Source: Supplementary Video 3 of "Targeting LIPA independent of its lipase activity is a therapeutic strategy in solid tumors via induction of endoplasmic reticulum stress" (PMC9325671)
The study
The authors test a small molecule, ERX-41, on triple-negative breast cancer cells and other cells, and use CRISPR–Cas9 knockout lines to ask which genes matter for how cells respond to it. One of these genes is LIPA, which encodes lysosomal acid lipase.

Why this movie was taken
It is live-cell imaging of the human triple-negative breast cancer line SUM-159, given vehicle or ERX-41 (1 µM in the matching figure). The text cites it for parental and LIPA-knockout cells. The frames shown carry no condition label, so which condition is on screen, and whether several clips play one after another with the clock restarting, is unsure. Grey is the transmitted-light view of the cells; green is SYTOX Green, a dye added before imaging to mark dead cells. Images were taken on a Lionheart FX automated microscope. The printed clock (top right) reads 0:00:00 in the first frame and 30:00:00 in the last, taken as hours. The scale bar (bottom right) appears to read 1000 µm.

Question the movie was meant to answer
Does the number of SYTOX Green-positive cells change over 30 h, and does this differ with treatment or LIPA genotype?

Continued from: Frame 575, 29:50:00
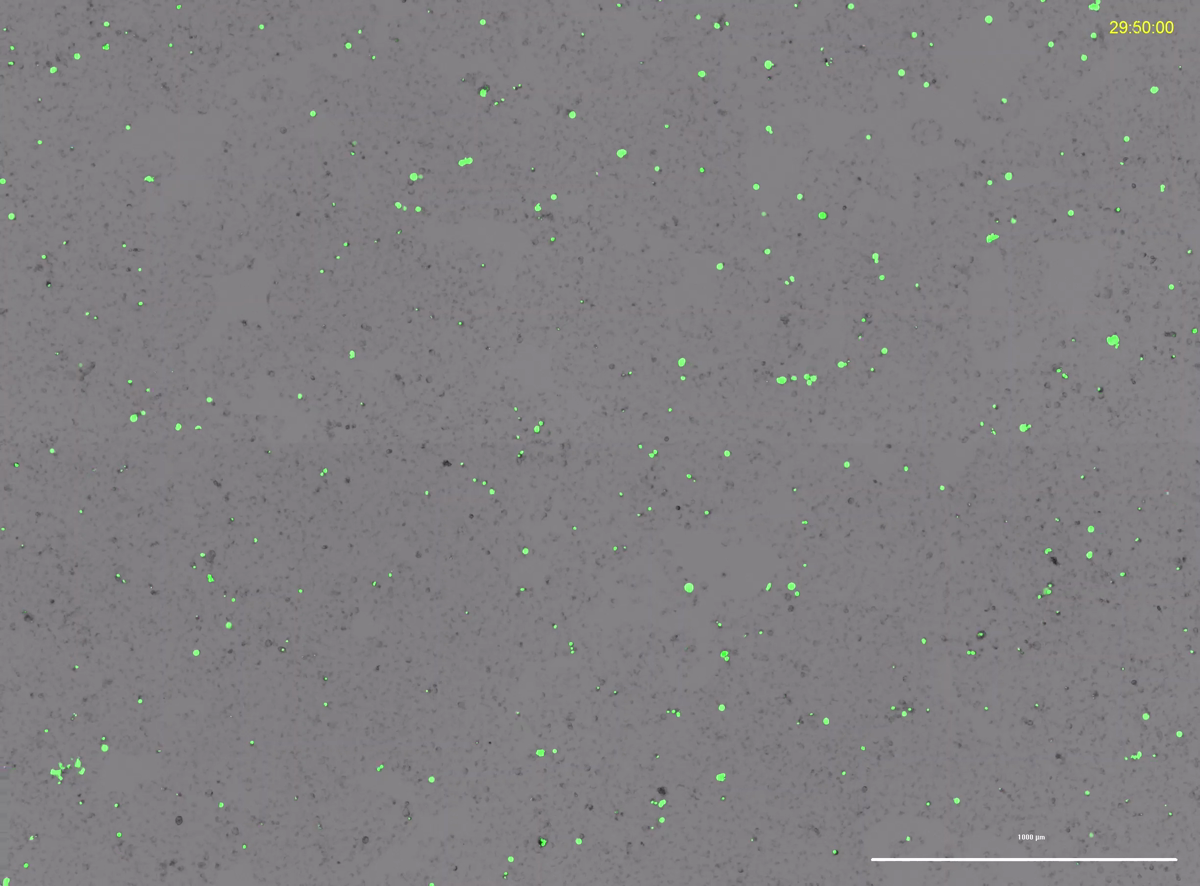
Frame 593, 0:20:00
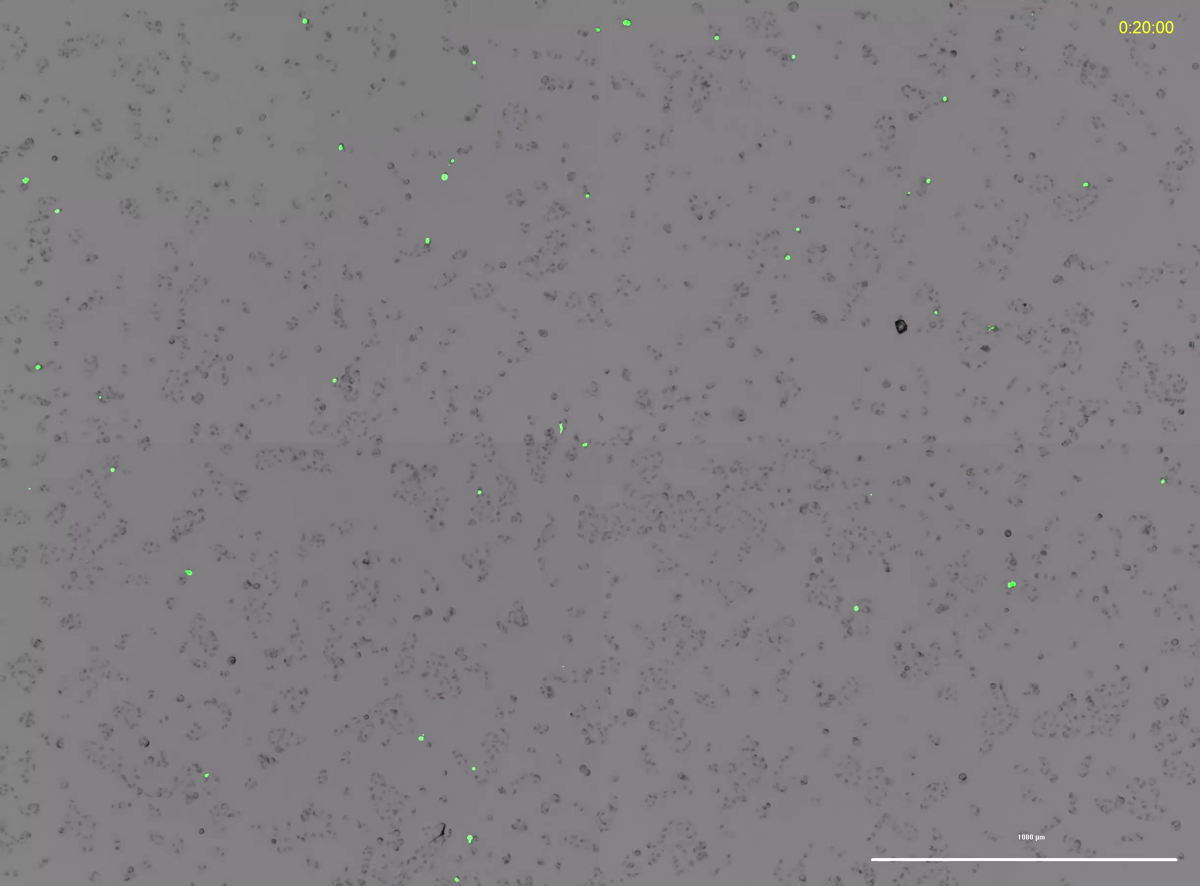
The movie now names a fourth culture, SUM-159 knockout cells treated with ERX-41, so the fall to roughly 40 SYTOX-positive spots is a new baseline, not clearance of the earlier corpses. At 20 minutes nearly all cells keep the dye out, and the few permeable nuclei are probably handling deaths.

These cells sit in loose patches separated by open gaps, much like the vehicle-treated knockouts early in their clip. Such an early appearance argues against drug as the cause of patchiness; it may reflect the line or its plating, and need not follow from LIPA loss.

This is the missing test, but wild-type cells also stayed quiet until about 3 h, so no protection can be read yet. If ERX-41 needs the deleted protein, presumably LIPA, these cells should skip the 3–6 h surge and track the knockout's vehicle background, near 300 by 30 h from a higher start. A wild-type-like surge would point to LIPA-independent killing.

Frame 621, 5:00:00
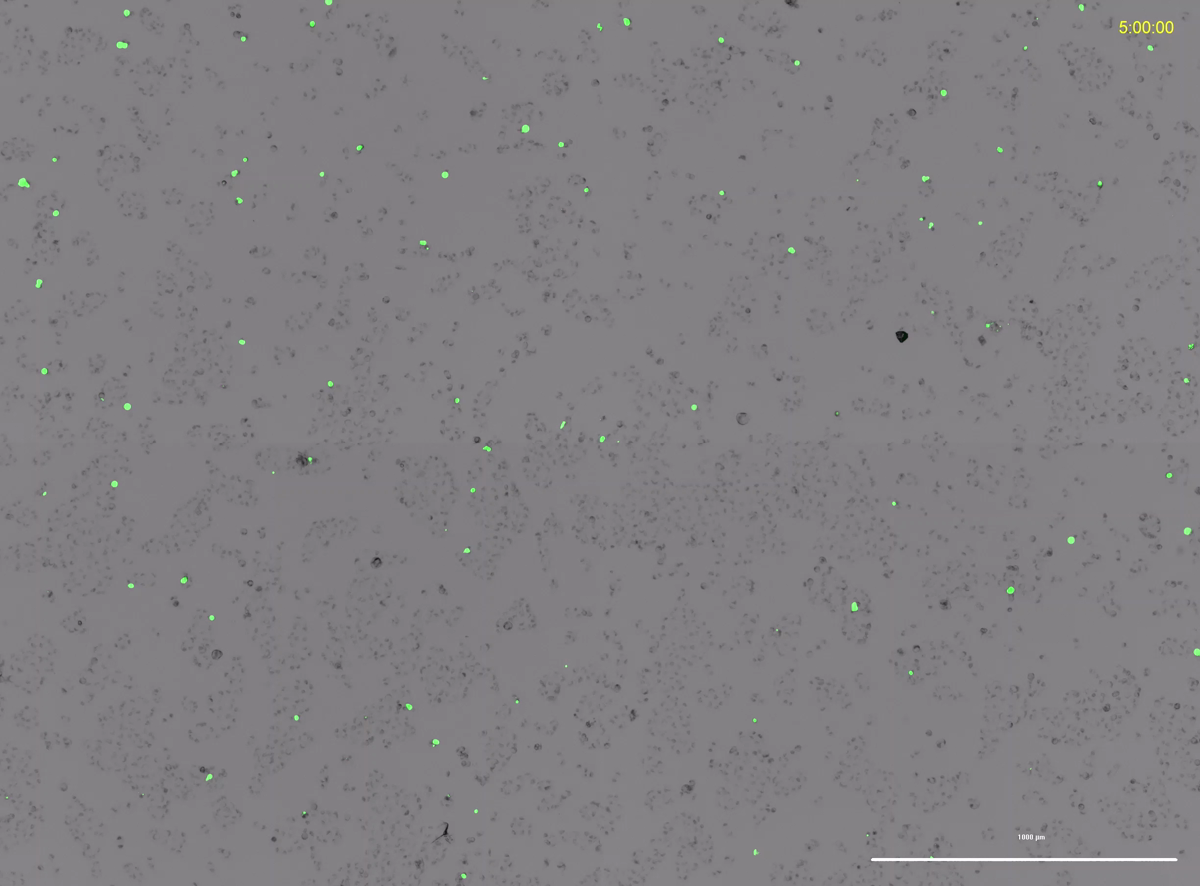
The ERX-41-treated knockout cells are not showing the early wave of membrane rupture seen in wild-type cells, the first sign here of protection. SYTOX-positive spots rise from roughly 40 to about 60 by 1:40 and 80–85 by 2:40, then creep only to about 90 by 5:00. Wild-type cells under drug were near 340 at 5:10 and climbing steeply; vehicle-treated knockouts had about 125 at 5 h.

Several round, bright bodies in the left half appear by 2:40 with no clear precursor and then stay put. They are probably loose corpses settling, with some genuine deaths among them. A dark clump left of centre gathers beside a positive nucleus from 3:40; most of it excludes dye.

Patches of intact cells look flatter and broader, so many cells are probably still spreading and crawling, though fading contrast could contribute. If ERX-41 needs the deleted protein, presumably LIPA, this calm is expected, but wild-type killing continued for more than a day, so delayed killing remains possible.

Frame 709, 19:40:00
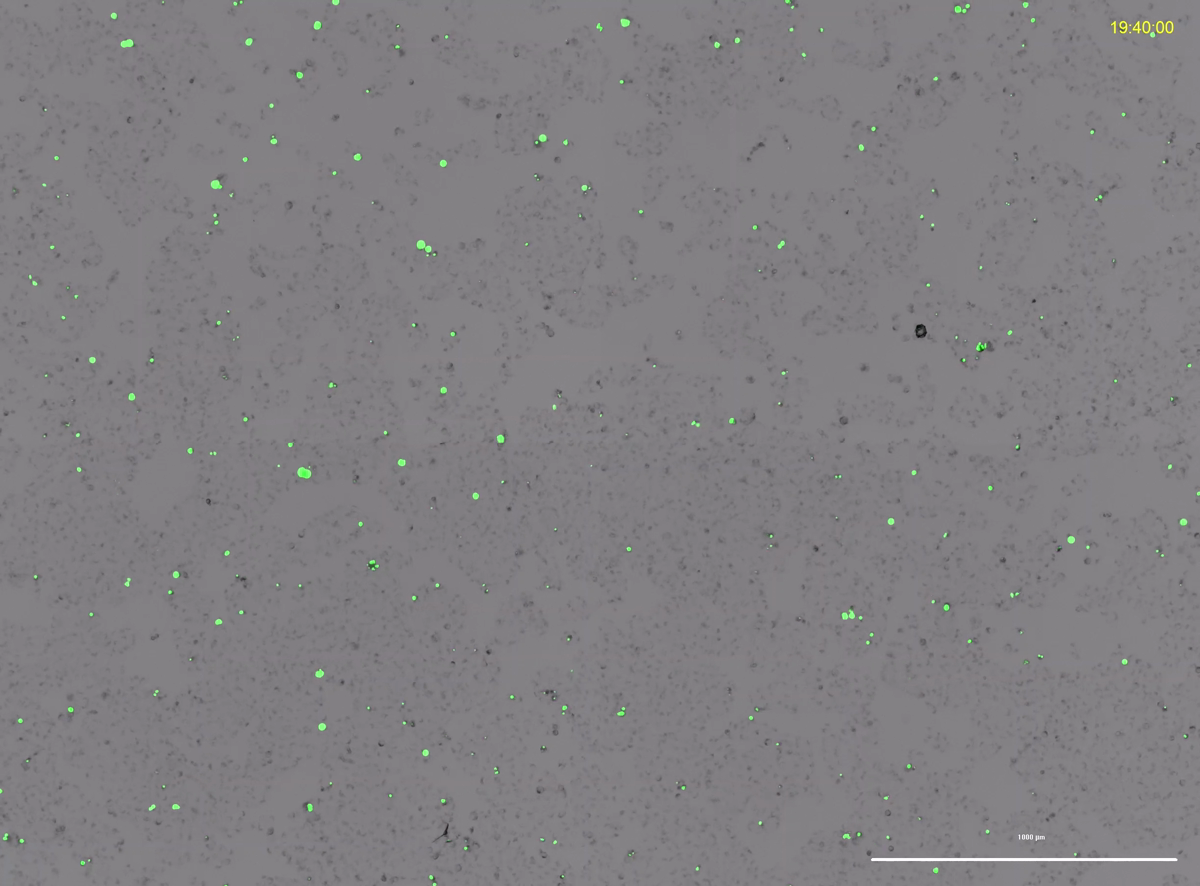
The ERX-41-treated knockout cells pass the period when wild-type cells died in large numbers without a surge of their own, so protection is now much likelier. SYTOX-positive spots reach only about 120 by 9:40, then climb gradually to roughly 230 by 19:40, about 11 per hour. Wild-type cells under drug had about 1,200 by 16:10, while vehicle-treated knockouts had about 220 at 19:50. These cells started lower than those controls and rise somewhat faster, so a small remaining drug effect is possible.

Some cells still die in place. The dark clump left of centre gains several positive nuclei by 7:40–9:40 and condenses into a large bright mass by 15:00; a second dark clump below it lights by 15:00. Many later spots are small, probably including nuclear fragments.

Intact cells spread from loose patches into a more continuous population, though gaps remain; cell-sized bodies increase by roughly half, so proliferation is likely as well as crawling. If the missing protein is LIPA, ERX-41 probably needs it to trigger most of this killing, though SYTOX cannot say whether its lipase activity matters. In ovarian cancer cells, LIPA knockout likewise lowers sensitivity to ERX-41, and restoring LIPA, but not a form lacking the drug-binding site, brings it back (PMC10854701).

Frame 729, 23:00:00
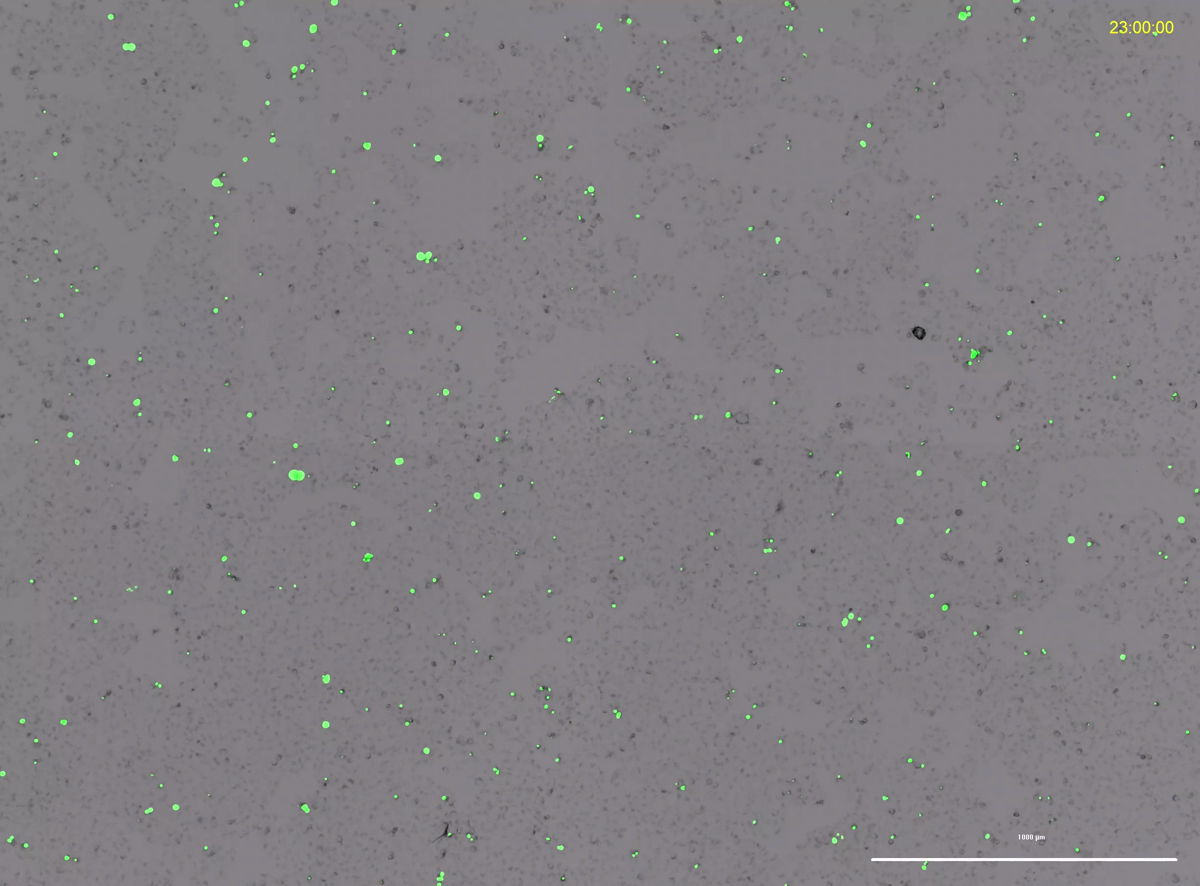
The ERX-41-treated knockout cells keep turning over slowly, with no sign of the sustained killing seen in wild-type cells. SYTOX-positive spots rise over these 3 h 20 min from about 230 to roughly 295, some 17–20 per hour. At the wild-type pace under drug, roughly 65–85 per hour, well over 200 would have been added. This makes simple delay a weaker explanation than protection, although death is quickening slightly.

Dead material also leaves the count. A bright nucleus in the lower-left region is intact at 21:20, dim at 21:40 and gone by 22:20, and another just below it is drawn out by 21:00 and gone by 21:40; these corpses probably detached or broke up. Others shift by up to about 50 µm, likely nudged by crawling neighbours, so some of the rise may be fragments and some real deaths are masked.

Most cells still exclude dye. A few dark dye-negative bodies have appeared, possibly rounding or stressed cells. The total now exceeds vehicle-treated knockouts at the same time (about 250) despite a lower start, so a small LIPA-independent drug effect is possible, but a gap this size could also be well-to-well variation.

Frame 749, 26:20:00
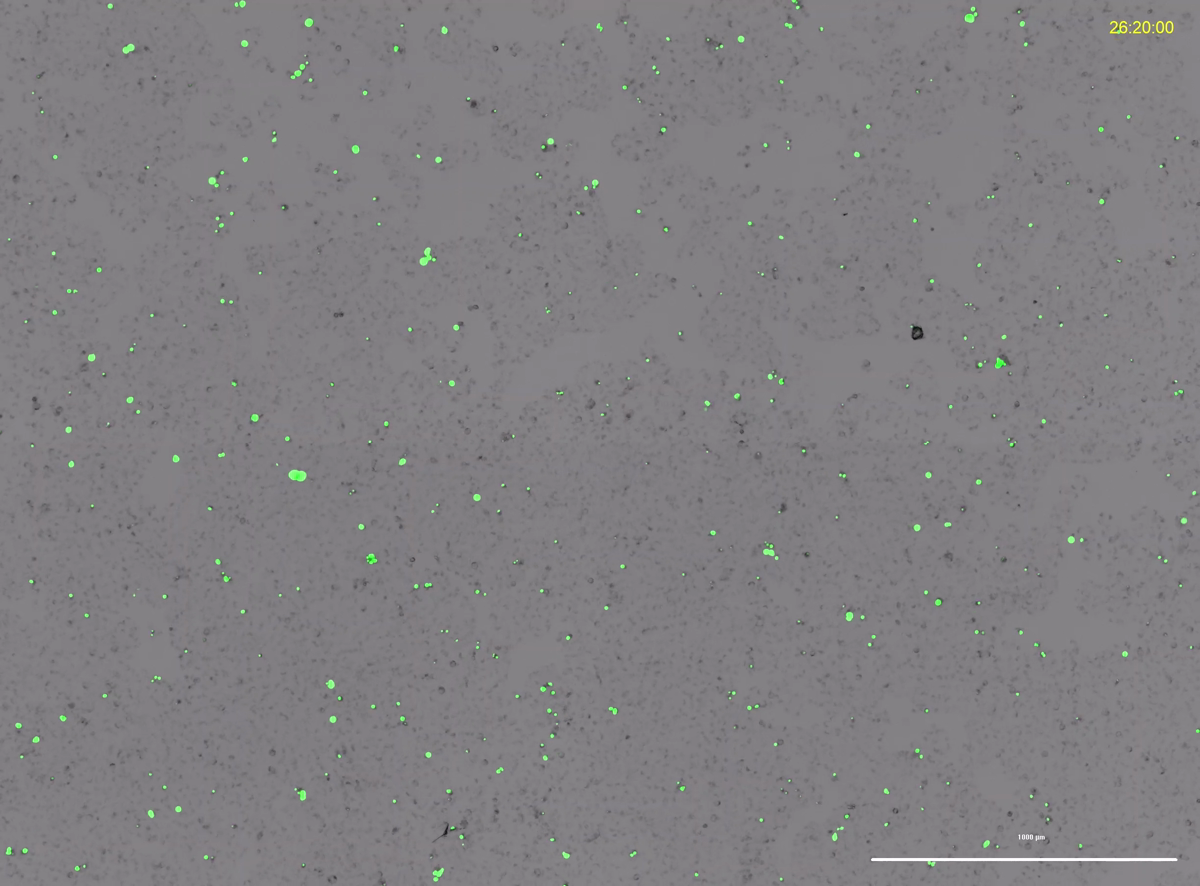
The ERX-41-treated knockout cells remain in slow turnover, still without the sustained killing seen in wild-type cells. SYTOX-positive spots rise from about 295 to roughly 340, some 12 per hour; the wild-type pace under drug would have added over 200. Resistance therefore persists through 26 h, although the count stands above vehicle-treated knockouts at this time (about 265).

Some cells still rupture. A dark, dye-excluding body in the upper left shows signal in place by about 24:40 and keeps it, and a small nucleus left of centre becomes larger and brighter, as if dye entry were still increasing or dead material were gathering there. Other dark bodies, including a pair in the left half, still exclude dye.

Corpses keep moving: a bright group in the upper left pivots within about an hour or two, probably nudged by crawling cells. Open gaps between living patches persist but have narrowed.

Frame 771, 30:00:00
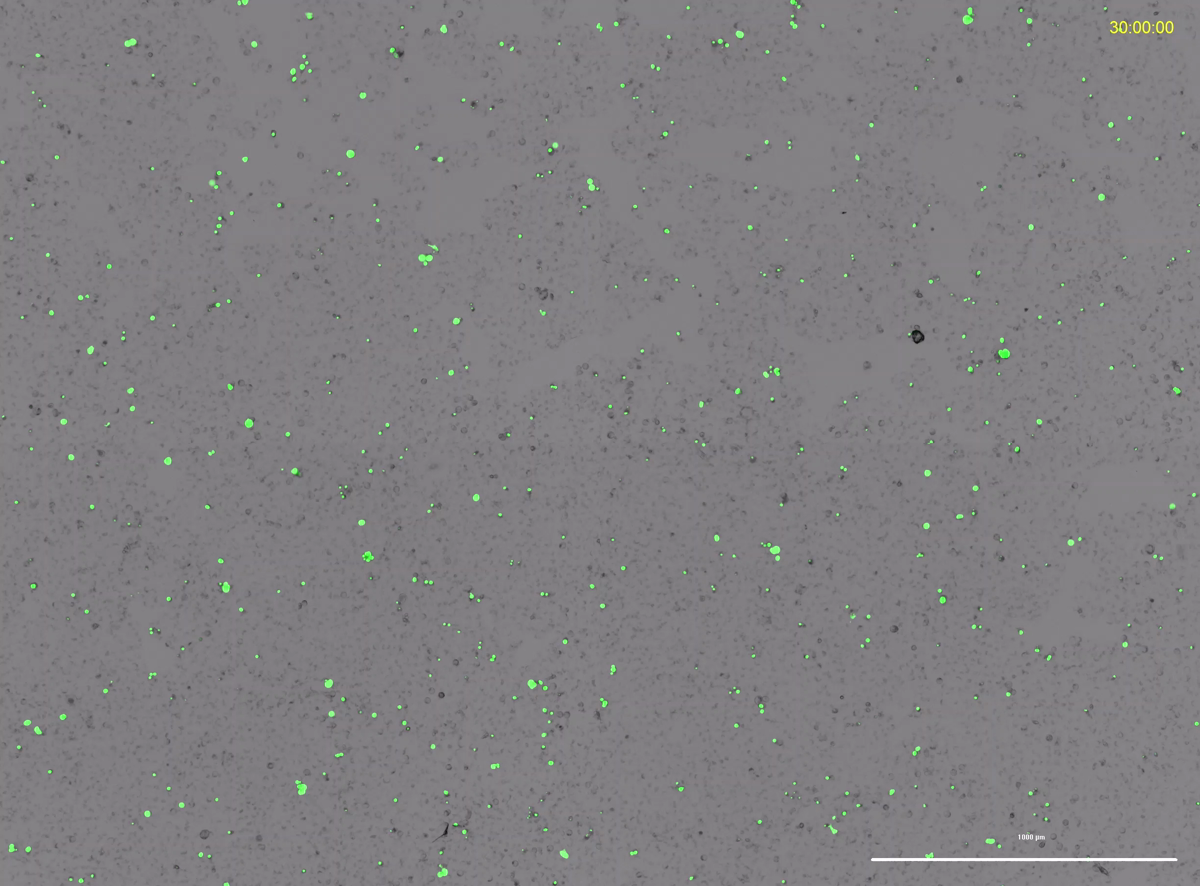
The ERX-41-treated knockout cells finish 30 h without the massive killing seen in wild-type cells, but their death rate rises at the end. SYTOX-positive spots climb from about 340 to roughly 430–475, near 30 per hour and the fastest sustained rise of this clip; the wild-type pace would have added well over 200. Many newcomers are small, so fragments contribute, but most spots that appear by 28:20 are still there at 30 h.

Left of centre, a dark clump gathers and carries several tiny positive specks by 28:20–29:00, probably a cell fragmenting, though collected debris is possible. A large bright doublet just above it narrows by 29:00 and is a single spot from 29:20, so dead material is also breaking up or detaching. Most cells still exclude dye, and cell-sized bodies have roughly doubled since the start, so this population has probably kept growing under drug.

Treated knockouts end about one-and-a-half-fold above vehicle-treated knockouts (300–315) but far below treated wild-type cells (2,000–2,500). If the missing protein is LIPA, ERX-41 needs it for most of this killing. The late excess could be a weak LIPA-independent effect, incomplete knockout, or variation between wells. Replicates, normalised counts and re-expression of LIPA, including a lipase-dead form, would test the cause and whether catalysis matters.

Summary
SYTOX Green enters only cells whose plasma membrane has ruptured, so the movie tracks late death in four SUM-159 cultures, whatever the death pathway. Wild-type cells with vehicle, named in the opening title, went from about two dozen positive nuclei to roughly 235 by 30 h. Wild-type cells given ERX-41 stayed quiet until about 3 h, then ruptured at some 160 per hour to 450–480 positives by 6:10, and at a steady 65–85 per hour to at least 2,000 (perhaps 2,500) by 29:50. Cells ruptured one by one across the dish, as if each passed its own failure point. Knockout cells, presumably lacking LIPA, went from about 85 to 300–315 with vehicle and from about 40 to 430–475 with ERX-41, without the early surge, while most kept intact membranes and their patches expanded. In other work, ERX-41 binds LIPA, blocks a protein-folding role it has in the endoplasmic reticulum and causes stress there, and restoring LIPA, but not a form lacking the drug-binding site, re-sensitises knockout ovarian cancer cells (PMC10854701). The movie itself shows neither binding nor stress. Corpses also moved, fragmented and disappeared, so counts only approximate cumulative death.

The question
SYTOX-positive cells increase in all four cultures, but by far the most in wild-type cells under ERX-41: nine- to tenfold above their vehicle control. The knockout prevents most of that increase: treated knockouts end about one-and-a-half-fold above their vehicle control, most of the excess arising late. The key frames are wild-type plus vehicle at 30:00 and wild-type plus drug at 0:10, 6:10 and 29:50, against knockout plus vehicle at 29:50 and knockout plus drug at 5:00, 19:40 and 30:00.

The movie answers clearly, as a large qualitative difference, for these clips. It answers only partly whether LIPA is the cause: the title cards say only "KO", contrast and density differ between lines, and each condition appears once. The small late excess in treated knockouts could be residual drug action or variation between wells. In the study's companion clips, ERX-41 also kills MDA-MB-231 cancer cells, mostly after 12 h, but not HMEC, so both the lag and the sensitivity depend on cell type.

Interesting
1. Treated wild-type cells rupture after a lag and then at a nearly constant rate for a day. They may differ in stress-buffering capacity, LIPA level or cell-cycle stage. The spread is clear, its cause a guess. Tracking single cells with endoplasmic reticulum stress and cell-cycle reporters, then measuring LIPA, would test this.

2. Knockout cells begin in loose patches with or without drug, whereas wild-type dead nuclei, which mark where cells sat, lie almost at random beyond close neighbours. LIPA loss might alter adhesion or motility, but clonal selection, plating or density is equally plausible, and wild-type cells are imaged at lower contrast. The knockout pattern is fairly certain, the comparison and cause less so. Several clones, re-expression and matched plating, with tracking and junction staining, would separate these.

3. Most clearly in the knockout cultures, dead nuclei are drawn into tendrils, shift and shrink to specks among living cells. Neighbours may drag or engulf them, although detachment, nuclease digestion or medium flow could contribute. I am confident of the losses, less so of neighbours' role. Higher-magnification imaging with labelled corpses, motility or phagocytosis inhibitors, and corpses alone as control would help.

